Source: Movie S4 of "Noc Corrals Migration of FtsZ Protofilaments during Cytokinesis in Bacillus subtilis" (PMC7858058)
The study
The authors grow B. subtilis in a microfluidic device that traps cells in narrow channels under steady medium flow, film them by time-lapse fluorescence microscopy, and compare wild type with cells lacking Noc, a DNA- and membrane-binding protein previously thought to take part in nucleoid occlusion. FtsZ is the early cell division scaffold protein that forms the Z-ring.

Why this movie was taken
It shows the noc mutant (strain DK6372, noc::kan, also ΔepsH); a separate movie shows the wild type. Purple/magenta is HBsu-mCherry, a nucleoid-binding protein that marks the chromosome; green is mNeongreen-FtsZ. Both tagged proteins are made in addition to an untagged copy. The cell outline is not labelled. The view holds four horizontal rows of cells, apparently one per channel, with no labels. Cells grow in LB medium at 37°C. One frame every 2 min, 100 frames, about 200 min. No clock or scale bar is visible.

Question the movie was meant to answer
In cells without Noc, where is FtsZ relative to the nucleoids, and how does this change as cells grow and chromosomes segregate?

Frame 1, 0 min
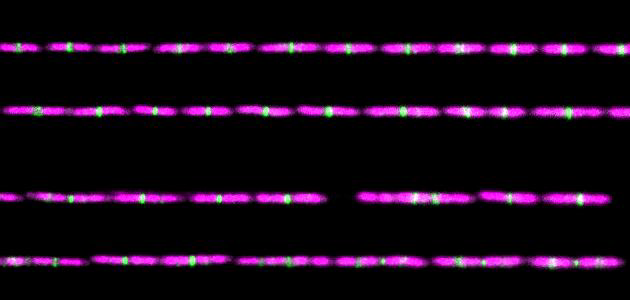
These rod-shaped *Bacillus subtilis* cells are growing and dividing in file, and each must build its septum between two segregating chromosomes. FtsZ polymerises into treadmilling filaments that gather into a Z-ring, which recruits the enzymes that build the septal wall. In other work, the Min system blocks division near the poles, while Noc, bound to both DNA and membrane, was thought to keep Z-rings off the nucleoid. These cells lack Noc, so the movie asks whether FtsZ now strays over the DNA or still finds the right place and time.

The population is unsynchronised, and most cells have already assembled FtsZ. Typically one compact mNeongreen-FtsZ band crosses the middle of an HBsu-marked nucleoid mass, and the dark gaps between masses, probably completed septa or poles, mostly lack FtsZ. Some bands sit where HBsu dips, between separating sister chromosomes; others coincide with strong HBsu signal, suggesting FtsZ assembled before segregation finished, although blur could fill a narrow DNA gap. One long mass carries two neighbouring FtsZ structures. In the last channel, small FtsZ dots between nucleoids, flanked by fainter, diffuse FtsZ over the DNA, are probably constricting rings with daughter-cell rings starting to form. A single frame cannot establish that order.

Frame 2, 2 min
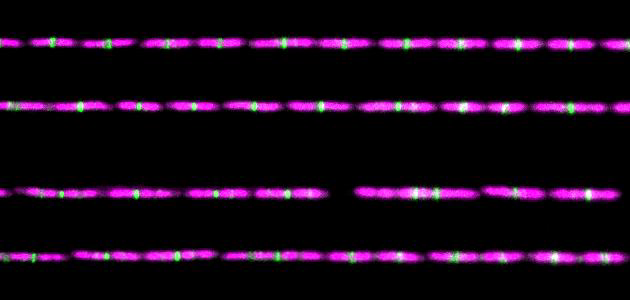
FtsZ is being handed over from finishing septa to new division sites. In the last channel, the three small FtsZ dots between neighbouring nucleoids have gone within one frame, while the fainter FtsZ over the flanking nucleoids remains and in several cells, most clearly beside the first lost dot, has tightened toward a band. This strengthens the earlier guess that the dots were closing rings. Their subunits probably return to the pool that feeds the daughters' rings, which thus begin while HBsu still fills the cell middle.

In the long two-ring cell, the second FtsZ structure has sharpened from a patchy cluster into a compact band, and neither ring has yet displaced the other. Ring condensation over DNA-rich regions is therefore possible without Noc, though only the wild type can show whether Noc matters here. FtsZ bands in the first channel have spread apart by about 5%, so growth continues briskly.

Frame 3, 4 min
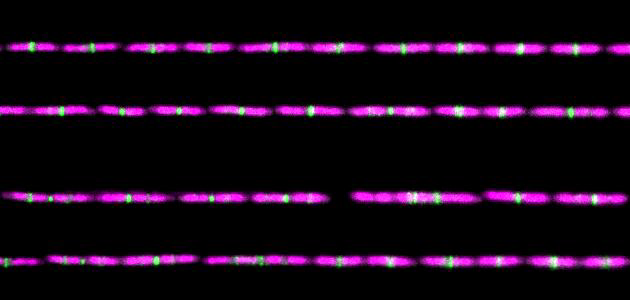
FtsZ rings are closing between separated sister nucleoids while the next rings form over the daughters' DNA. In the leftmost long cell of the third channel, the mid-cell ring has shrunk to a dot in the HBsu gap, and faint FtsZ in one daughter has condensed into a clear band. A mid-cell ring in the last channel has likewise shrunk as FtsZ gathers in the adjoining nucleoid. A second-channel ring now spans less of the cell's width, with diffuse FtsZ over both sister nucleoids. These cells directly show the shrinking step, which supports the handover sequence. New rings strengthen before the old dot disappears, so subunits probably transfer gradually through treadmilling and exchange.

In the two-ring cell, both structures persist. One has loosened into a close doublet, probably filament bundles rearranging, so its earlier compactness was not stable. Neither has visibly constricted, so FtsZ assembly over DNA is not yet leading to division there.

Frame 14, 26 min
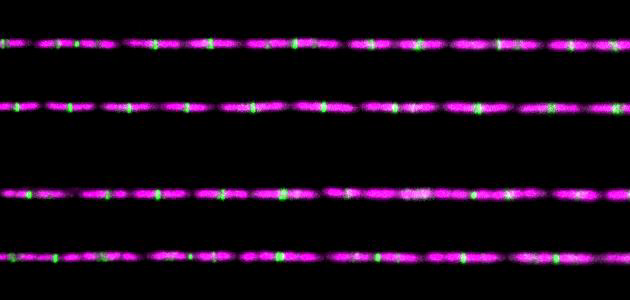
Division is completing between separated nucleoids while daughter cells start new rings over unsegregated DNA. In the second channel, one ring shrank to a dot at about 12 min as FtsZ gathered in both daughters, and by 16 min the dot was gone. The daughters' FtsZ has stayed near mid-nucleoid as broad bands for about 10 min, so ring closure is fast and condensation slower. A third-channel cell repeated the handover, its ring dot disappearing by 18 min.

The long two-ring cell has resolved its competition. Its mid-cell doublet loosened into a broad FtsZ patch over HBsu-rich DNA, while the neighbouring ring, roughly two-thirds along, stayed compact and has now shrunk to a dot where HBsu dips. New FtsZ has appeared on both sides, farther out. Assembly over DNA without Noc therefore does not commit a site to division; the winner probably recruited the septal machinery as the chromosomes separated there, though competition for FtsZ subunits may also have weakened the loser.

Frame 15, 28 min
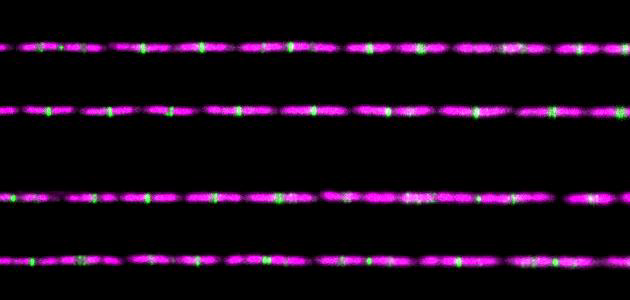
FtsZ is moving from closing septa into the next rings. In the last channel, one dot between separated nucleoids has disappeared since 26 min, and FtsZ in one flanking nucleoid has sharpened into a band. Two other rings there have become smaller and more dot-like, with diffuse FtsZ over neighbouring DNA. In the first channel, a dot has nearly faded while FtsZ strengthens beside it.

In the long cell that held two rings, the compact ring persists as a smaller dot where HBsu dips, and the FtsZ just beyond it has tightened into a band within the nucleoid. The broad mid-cell patch remains loose, so FtsZ released by the closing ring is probably not simply drawn to the nearest older site.

One first-channel cell differs: its narrow band has given way to diffuse FtsZ over continuous HBsu signal, without a visible dot. It may have dispersed before constricting, although rapid closure between frames remains possible.

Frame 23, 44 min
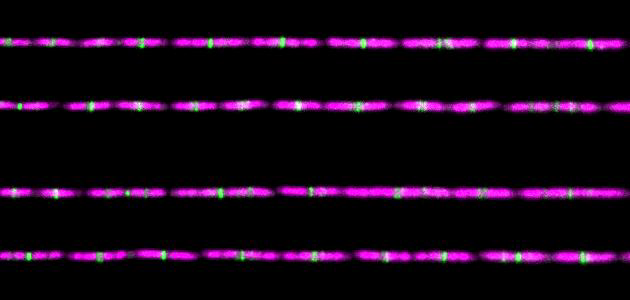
Most FtsZ rings are finishing division and passing FtsZ to the daughters. Four neighbouring second-channel cells lost their rings between separating nucleoids by 42 min, as broad FtsZ structures formed over both sister DNA masses. In a first-channel cell, the daughter bands were already clear at 36 min while the old dot remained; it was gone by 38 min. A compact last-channel doublet closed as two side-by-side dots at 32 min; one was lost by 34 min and the other had faded by 38 min. A doublet can therefore be a pair of working rings rather than one ring coming apart.

Other FtsZ assemblies scatter without visible constriction. Near the end of the second channel, a mid-cell band loosened, briefly tightened, then by 42 min had become a weaker full-width band flanked by two FtsZ structures over DNA. Without Noc, filaments may escape sideways from the ring, although disassembly and reassembly would look similar.

The former two-ring cell lost its off-centre dot by 30 min, leaving an HBsu gap, so division there was probably completed. Its broad patch has since split into separate weak structures, and the neighbouring daughter's band thinned without closing. The first-channel cell with diffuse FtsZ resolved into two bands by 34 min, but this does not settle whether its earlier ring closed or dispersed.

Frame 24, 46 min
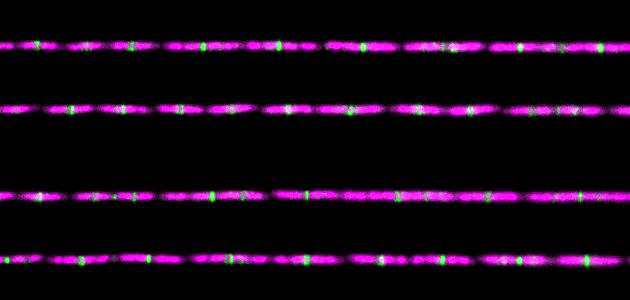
The cells continue to pass FtsZ from closing septa to new sites, and one third-channel cell catches the handover partway. The dot between its separated nucleoids has dimmed and shrunk but not vanished, while FtsZ in one daughter has tightened into a full-width band; its sister's FtsZ is still broader. The two daughters draw on FtsZ at the same time yet condense it at different rates, so local filament bundling probably sets the pace as well as subunit supply.

In the second channel, several of the broad structures left after the recent divisions, including one near the far end, have narrowed into bands where HBsu signal is still strong. Filaments can therefore gather near mid-nucleoid without Noc, before an obvious DNA gap opens.

The weak mid-cell band near the end of that channel has faded further, still without clear shrinkage to a dot, while the FtsZ flanking it persists. This favours dispersal over constriction, though one frame is thin evidence.

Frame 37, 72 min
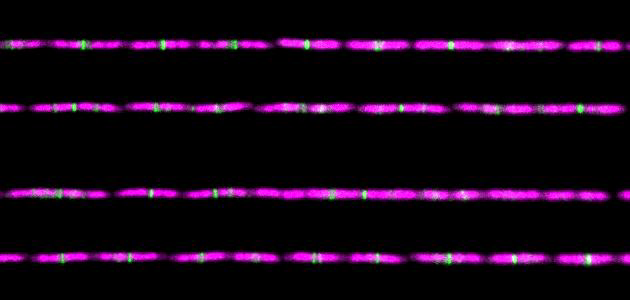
Cells without Noc still close many rings between separated nucleoids, but some lose a ring while their chromosomes keep segregating. In the third-channel long cell, a full-width FtsZ doublet at 50 min loosened by 54 min and was gone by 64 min with no dot stage. The HBsu mass beneath it then split into two lobes, leaving neighbouring nucleoids with no clear FtsZ.

In the cell near the end of the second channel, the fading mid-cell band vanished by 50 min, supporting dispersal. One flanking band became the dominant ring and is now shrinking where HBsu dips, while weak FtsZ has returned to the older, unused gap. Segregation alone therefore does not hold a ring; filaments probably drift or depolymerise before the septal machinery anchors them. An HBsu dip alone is thus not proof of a septum.

Handover otherwise continues: the third-channel dot was gone by 50 min, and two last-channel dots disappeared between 68 and 72 min, with FtsZ already in both daughters.

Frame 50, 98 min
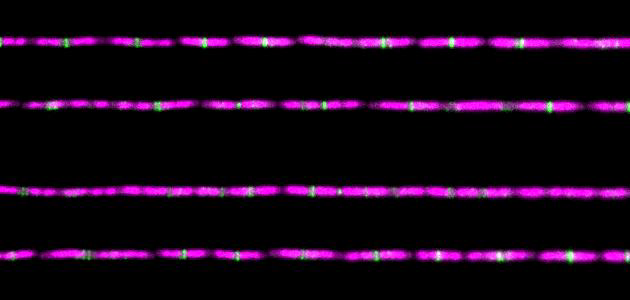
[98 min] FtsZ is cycling from ring to ring, but cells complete the cycle at very different rates. In the third channel, a ring closed to a dot by 76 min and was gone by 80 min. One daughter's band, already visible at 76 min, has now become a dot itself, with FtsZ in both flanking nucleoids. The broad FtsZ neighbouring the original ring instead loosened and persists as a weak band that has not closed.

A last-channel cell shows another delay: its FtsZ doublet has stayed near mid-cell for the whole interval while its HBsu mass lengthened by more than half and began separating. Nearby rings closed meanwhile, so growth and segregation do not by themselves trigger constriction. Its filaments may be poorly bundled or lack septal enzymes.

Doublets can recover: one in the second channel spread, then condensed by 94 min into a compact ring where HBsu dips, leaving weak FtsZ to one side. Without Noc, some filaments probably drift from the main ring, though the wild type is needed to attribute this to Noc.

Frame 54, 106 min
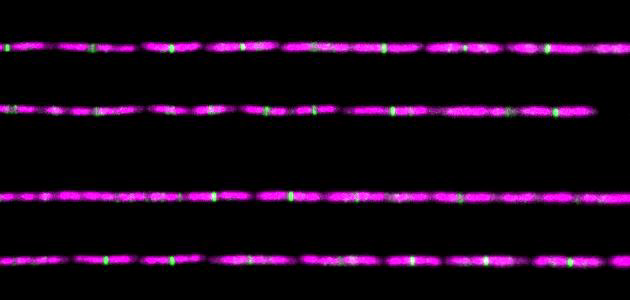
A ring that earlier spread apart has now completed division. In the second channel, the ring that condensed from a doublet shrank to a dot by 102 min, was tiny at 104 min and is gone, leaving bands in both daughters. The weak FtsZ beside it, which I read as drifting filaments, sat mid-daughter and became one of these bands, so early daughter-ring assembly is the better explanation.

Handover is unequal in the third channel: the dot vanished by 100 min, one daughter's band became compact and its sister's stayed weak. In a first-channel cell, a full-width ring closed to a dot in about 8 min, with faint FtsZ over both nucleoids. The delayed last-channel doublet loosened by 102 min, then left view, so its fate is unknown.

Cells beyond an FtsZ-free gap detached from the second file between 102 and 104 min, supporting that gap as a finished septum. Autolysins probably split its wall before flow carried them away.

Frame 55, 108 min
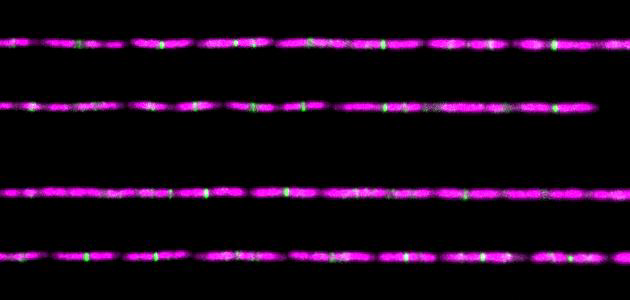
Several septa are finishing within this single interval while FtsZ gathers at the next mid-cell sites. In a first-channel cell the small dot between separated nucleoids has vanished, and one daughter's FtsZ has condensed into a patch over its HBsu mass while its sister's stays faint. Another dot in that channel persists as weak FtsZ appears near the middle of one adjoining nucleoid. In the second channel, a ring has shrunk toward a dot with new faint FtsZ over one daughter's DNA. The last ring of the last channel has also shrunk, flanked by diffuse FtsZ. Assembly over DNA again begins before the old ring is fully gone.

FtsZ is also tightening without a closing ring beside it: a broad second-channel patch has become a narrow full-width band within HBsu signal. In the third channel, weak FtsZ at a nucleoid's edge, beside an HBsu gap, has sharpened. It may be a late ring at a previously skipped gap, or a transient polar assembly; its persistence should tell.

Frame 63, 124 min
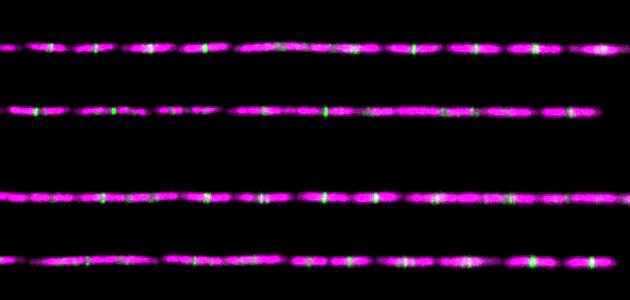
The late FtsZ assembly beside the third channel's HBsu gap was a working ring: it brightened, spanned the cell until about 116 min, shrank to a small dot at 120–122 min and is almost gone at 124 min. A site left behind by segregation can therefore still be used, so it was probably a delayed division rather than a transient polar assembly.

Ordinary handover was faster. A neighbouring third-channel ring was compact at 110 min and gone by 114 min, with FtsZ already over both daughters' HBsu-rich centres; these became bands by 118 min and have stayed compact. In the cell beside them, born when another septum's dot faded by 118 min, the new band has instead split into a doublet, so condensation remains reversible and differs between neighbours.

Failures cluster in long cells. In the first channel, a patch tightened at 118 min, then spread again by 124 min; a second-channel band broke into weak, separated structures. A last-channel cell's HBsu mass lengthened by about 40% with mostly diffuse FtsZ, gaining only a faint narrow band. Growth continues while these rings stall, probably because filaments fail to bundle or anchor stably. Whether losing Noc causes this needs the wild type.

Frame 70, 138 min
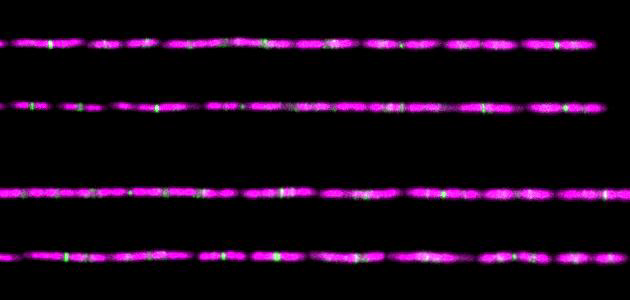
Cells keep closing rings at separated nucleoids, while several neighbours fail to condense theirs. In the last channel, the final ring was a dot by 132 min and gone by 134 min. A third-channel ring and a first-channel ring each became dots at 136 min and vanished by 138 min, so the last step takes only minutes. At several sites the daughters hold only faint FtsZ afterward, so a strong new ring is not needed for closure.

FtsZ condensation varies even within one cell or pair. In a long last-channel cell, one HBsu lobe turned weak FtsZ into a sharp ring as its DNA thinned there, while the other stayed diffuse. The third-channel doublet loosened into a patch, yet one farther along tightened into a narrow ring. Shared growth conditions therefore do not set the timing; local bundling probably does.

In the second channel, FtsZ beside an HBsu gap faded without a clear dot while the next nucleoid gathered a mid-cell band. That site was probably abandoned, although a weak late septum remains possible.

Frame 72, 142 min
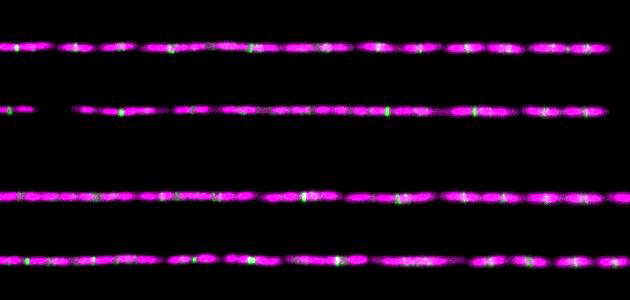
Divisions are ending in a burst, and FtsZ is gathering in the new daughter cells. Every channel had a small FtsZ dot between separated nucleoids at 138 min that was gone by 140 min. Two more, near the far ends of the second and third channels, dimmed at 140 min and vanished by 142 min, while the last dot of the first channel is barely visible. FtsZ over these daughters' DNA sharpened as the dots dimmed, again suggesting a shared subunit pool.

Condensation can also be quick without a neighbouring dot: scattered FtsZ in a long second-channel cell narrowed by 140 min and is now a bright, full-width ring. Yet a long last-channel nucleoid still holds only diffuse FtsZ, and a third-channel patch has partly resolved into two unequal bands. Filament bundling thus probably remains a local variable.

The second-channel file broke at an FtsZ-free HBsu gap between 138 and 140 min, so that gap was a finished septum whose wall had probably been split by autolysins.

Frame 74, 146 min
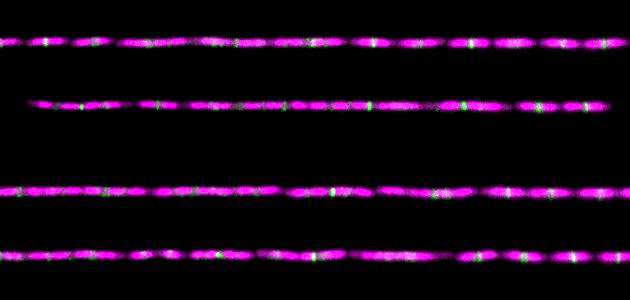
Newborn cells are turning the FtsZ freed by the recent burst of divisions into new rings. Short cells in the first and last channels have tightened broad FtsZ into narrow bands while HBsu still fills their middles, within about six minutes of neighbouring dots vanishing. Closure also continues: in the last channel one dot between separated nucleoids faded at 144 min and is gone, and the next ring has shrunk to a small dot. A second-channel dot is smaller but persists, while a ring farther along has become shorter as the HBsu gap around it clears.

Long cells are less consistent. Two first-channel assemblies that were distinct at 142 min have faded into weak or diffuse FtsZ; neither shows a clear closing dot, so they probably dispersed. Yet a long second-channel cell gathered weak FtsZ into a narrow band by 144 min. The last channel's long nucleoid stays diffuse, and the third-channel patch remains broad. Cell length alone therefore does not determine bundling.

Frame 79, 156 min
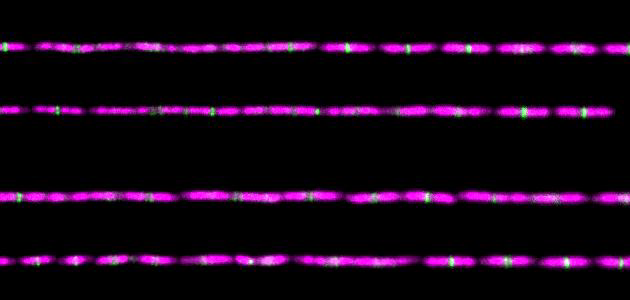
Rings at separating chromosomes are running through closure together, while a long third-channel cell shifts its FtsZ from one site to another. In the second channel, a ring still spanning the cell at 148 min was a dot by 152 min and gone by 156 min, leaving an HBsu gap and a broad, slower FtsZ band in one daughter. A third-channel ring vanished by 154 min with bands already in both daughters; one has since sharpened more than its sister. Two others, in the second and last channels, are now dots.

The third-channel patch tightened into a narrow mid-cell band at 152 min, then faded within four minutes without a dot, while weak FtsZ nearer one end condensed into a narrow band. This looks like the earlier two-ring cell, and suggests that neighbouring sites compete for filaments until one is anchored. By contrast, a weak second-channel band has become a compact ring where HBsu dips, so condensation and chromosome separation can advance together.

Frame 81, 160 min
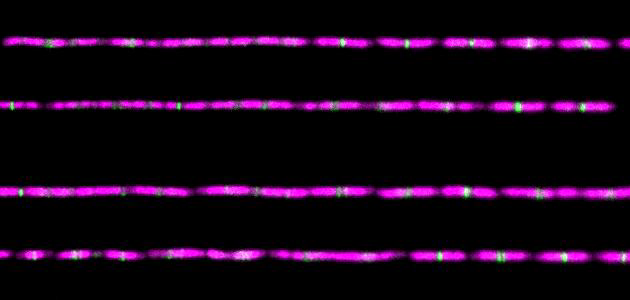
Two septa are finishing and releasing FtsZ, while rings elsewhere follow opposite paths. In the last channel, the bright dot between separated nucleoids vanished by 158 min, leaving clear FtsZ over only one sister. The second-channel dot shrank at 158 min and is now gone, as FtsZ gathers into a weak band in one daughter and a broader one in the other. A third-channel ring and a first-channel ring have contracted to dots, the former with faint FtsZ already in an adjoining nucleoid.

Condensation remains uneven. In a first-channel cell, broad FtsZ tightened into a bright band over continuous HBsu, but a band in the long cell upstream faded into diffuse signal without a dot, so it probably dispersed. A third-channel ring also loosened through a doublet into a broad patch.

In the long third-channel cell, the end-proximal band persists but has broadened while HBsu separates into lobes beside it. My suggestion that it had won the competition is therefore premature: it is not yet visibly constricting.

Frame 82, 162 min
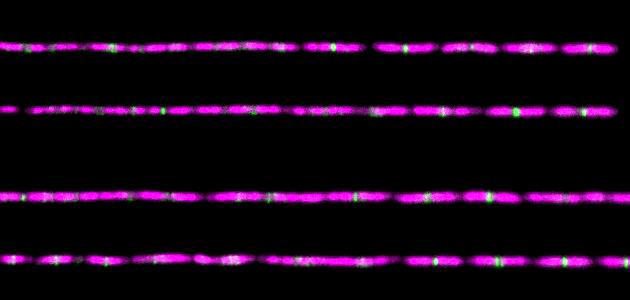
FtsZ filaments are gathering into tighter rings in several cells, while rings already at separating chromosomes advance toward closure at their own pace. In the third channel, a split FtsZ band over HBsu-rich DNA has merged into one narrow, full-width ring, so splitting is again reversible. In the second channel, a broad, weak band has likewise narrowed while HBsu signal still surrounds it. Its bright neighbour, where HBsu dips, has barely changed, so it is probably anchored.

The contracted first-channel ring has dimmed to a tiny dot, and the leftmost third-channel dot has faded, both probably nearing closure. The first-channel band that had just become bright over continuous HBsu has weakened and broadened, however, so that tightening was not a lasting commitment.

The first-channel file has also lost the cells beyond its FtsZ-free gap, which fits a finished septum whose wall had split. The long last-channel nucleoid still lacks a compact ring.

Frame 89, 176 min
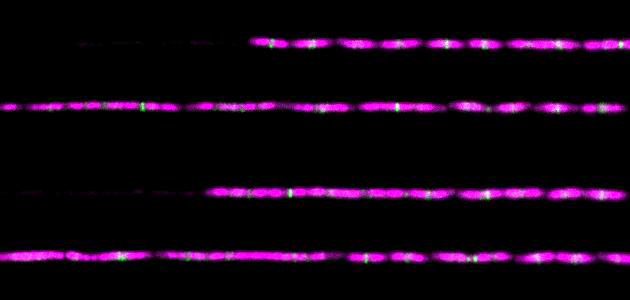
Long cells are dying in two channels while their neighbours keep dividing. In the first channel, everything upstream of one HBsu gap had pulled back by at least a cell length and thinned by 168 min; HBsu, lobed two minutes earlier, lay evenly along it, and its FtsZ bands had mostly dissolved. By 172 min nearly all signal was gone, leaving faint remnants in place. The third channel repeated this at 170–174 min. Detached healthy cells would keep their nucleoids and rings, so the envelopes probably failed, losing turgor and then contents. Each stretch failed as a unit and held mostly shallow HBsu dips, so it was probably one or a few undivided filaments. Stalled division may have weakened them; the trigger is not reported, and prophages or autolysins, which lyse *B. subtilis* in other work [PMC4243946], are only candidates.

Elsewhere, septa close normally. A last-channel doublet has shrunk to two neighbouring dots as HBsu cleared around them; if both close, they could pinch off a DNA-poor minicell. The second-channel ring I called anchored was a dot by 168 min and is almost gone, while its narrowed neighbour brightened into a full-width ring over continuous HBsu. The merged third-channel ring was a dot by 174 min and is fading, so recovery from splitting led to probable division. The last channel's long nucleoid has lengthened by roughly 40% without a compact ring.

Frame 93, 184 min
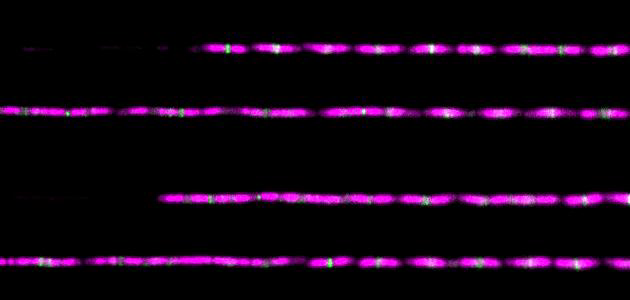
FtsZ rings are closing at several sites, and one constricts with DNA still close on both sides. The lasting second-channel ring shrank steadily from full width to a small dot while HBsu only dipped beneath it, as FtsZ gathered in both flanking nucleoids, more strongly in one. Constriction can therefore start before a wide DNA gap opens. DNA translocases such as SftA and SpoIIIE, known from other work, could help clear the last DNA, although blur may hide a narrow gap. A ring farther upstream and one in the third channel also became dots over these eight minutes.

The last-channel paired rings finished in sequence: one dot was lost by 178 min, and the other faded by 182 min. A faint spot of HBsu and FtsZ now lies in the widening gap between the sister nucleoids, just where the pair closed. That fits two septa enclosing a small compartment, but without a cell outline a minicell cannot be confirmed.

Elsewhere, a bright third-channel band broadened by 178 min and weakened without a dot, yet a faint full-width band still marks the site, so it has loosened rather than been abandoned. Its neighbour tightened at 182 min, then loosened. The long last-channel nucleoid still lacks a compact ring.

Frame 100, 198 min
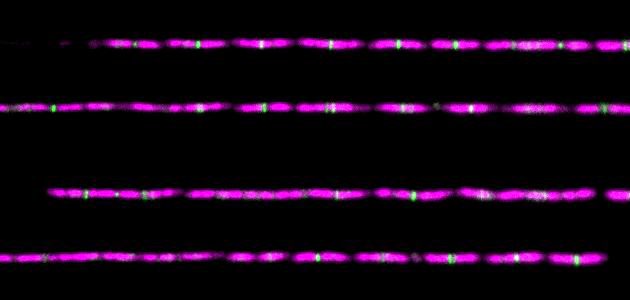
FtsZ is again moving from closing rings into daughters, with most first-channel cells now holding compact mid-cell rings. In the leading third-channel cell, an old dot vanished by 186 min, and the daughter ring beside it sharpened by 188 min, then shrank to a tiny dot as bands formed in both next daughters. One closure can thus follow another within about 12 min, so new rings need not wait long. These leading cells grow into channel space emptied by the lysed filaments.

The second channel's lasting ring closed by 188 min. One daughter condensed its FtsZ into a compact ring while its sister holds a doublet, again pointing to local bundling. A broad band upstream also tightened as HBsu cleared beneath it.

The faint spot of both proteins left where the last channel's paired rings closed has stayed in that gap, apart from both nucleoids, for about 16 min, as a minicell should. A similar spot persists in a second-channel gap where only one ring was resolved, so such spots do not prove paired septa.

The last channel's long nucleoid has separated into lobes without a compact ring. Without Noc, then, FtsZ usually still finds mid-cell and closes as chromosomes part, but often unsteadily; only the wild type can show whether Noc loss causes that.

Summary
FtsZ filaments gather near mid-nucleoid, tighten into a ring, close as sister chromosomes separate, and return to the daughters' new rings, probably through subunit exchange. Without Noc, this cycle ran in unsynchronised cells throughout the movie. At 0 min most nucleoids carried an FtsZ band. By 2–4 min dots between nucleoids were vanishing while daughter FtsZ condensed, and the same handover recurred until the end, with a burst at 138–142 min. A full-width ring could become a dot in about 8 min and then vanish within minutes.

Condensation was less reliable. In one long cell two assemblies competed; one was gone by 30 min after shrinking to a dot, while the other broke apart (44 min). Other bands loosened, split or faded without a dot (50–64, 118–124, 152–156 min), yet some re-formed and closed (94–106 min). Long nucleoids sometimes kept growing and segregating without a compact ring. Some files broke cleanly at FtsZ-free gaps, probably finished septa. At 168–174 min, however, long stretches in two channels lost their nucleoid pattern and FtsZ bands, then nearly all signal: probable lysis.

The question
Without Noc, FtsZ usually assembles near the middle of HBsu-rich nucleoids before an obvious DNA gap opens (0, 46, 108, 198 min). As the chromosomes segregate, the ring comes to lie in the HBsu dip and shrinks to a dot there, while FtsZ collects over the daughters' DNA (4, 26, 156 min). Some FtsZ instead spreads beside the ring, splits or disperses over the nucleoid (44, 72, 124 min); filaments may be escaping, but local disassembly and reassembly could look the same.

The study's wild-type movie helps. There too, rings form over DNA: 35–40% of FtsZ assemblies lay over undipped HBsu, against 27–44% here. But without Noc the assemblies were wider along the cell (median about 13%, upper quartile roughly 25–35%) and held about 58% rather than 66% of the FtsZ signal above background. So Noc loss goes with spread FtsZ more than with a new ring position. This is one movie per strain, and FtsZ was dimmer in the mutant.

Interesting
1. Two channels lysed within minutes, each as a long unit with mostly shallow HBsu dips (168–174 min). Undivided filaments may be fragile, or a shared stress may have struck. Lysis is fairly certain, its cause unknown. A membrane dye with a permeability dye, and many more channels, would test whether length predicts death.

2. Last-channel doublets twice closed as two rings (32–38 and 176–182 min). The second left a spot of both proteins in the gap until 198 min, which fits a minicell. The closures are fairly certain; the minicell is a guess. The wild-type movie shows a similar paired closure followed by a spot, so Noc loss is not required. A membrane dye and a DNA dye would test it.

3. Some sites lost FtsZ as segregation continued, whereas one third-channel site beside an HBsu gap closed late (108–124 min). Segregation and ring anchoring may therefore be separable. I am moderately confident. Tracking FtsZ with an anchor such as FtsA or SepF, plus a septal enzyme such as PBP2B, could show which recruitment step fails.

4. Sister cells often condensed FtsZ at different rates (46, 106, 198 min). Unequal FtsZ inheritance or local bundling could cause this. Quantify FtsZ per daughter, then vary FtsZ or the bundling protein ZapA.

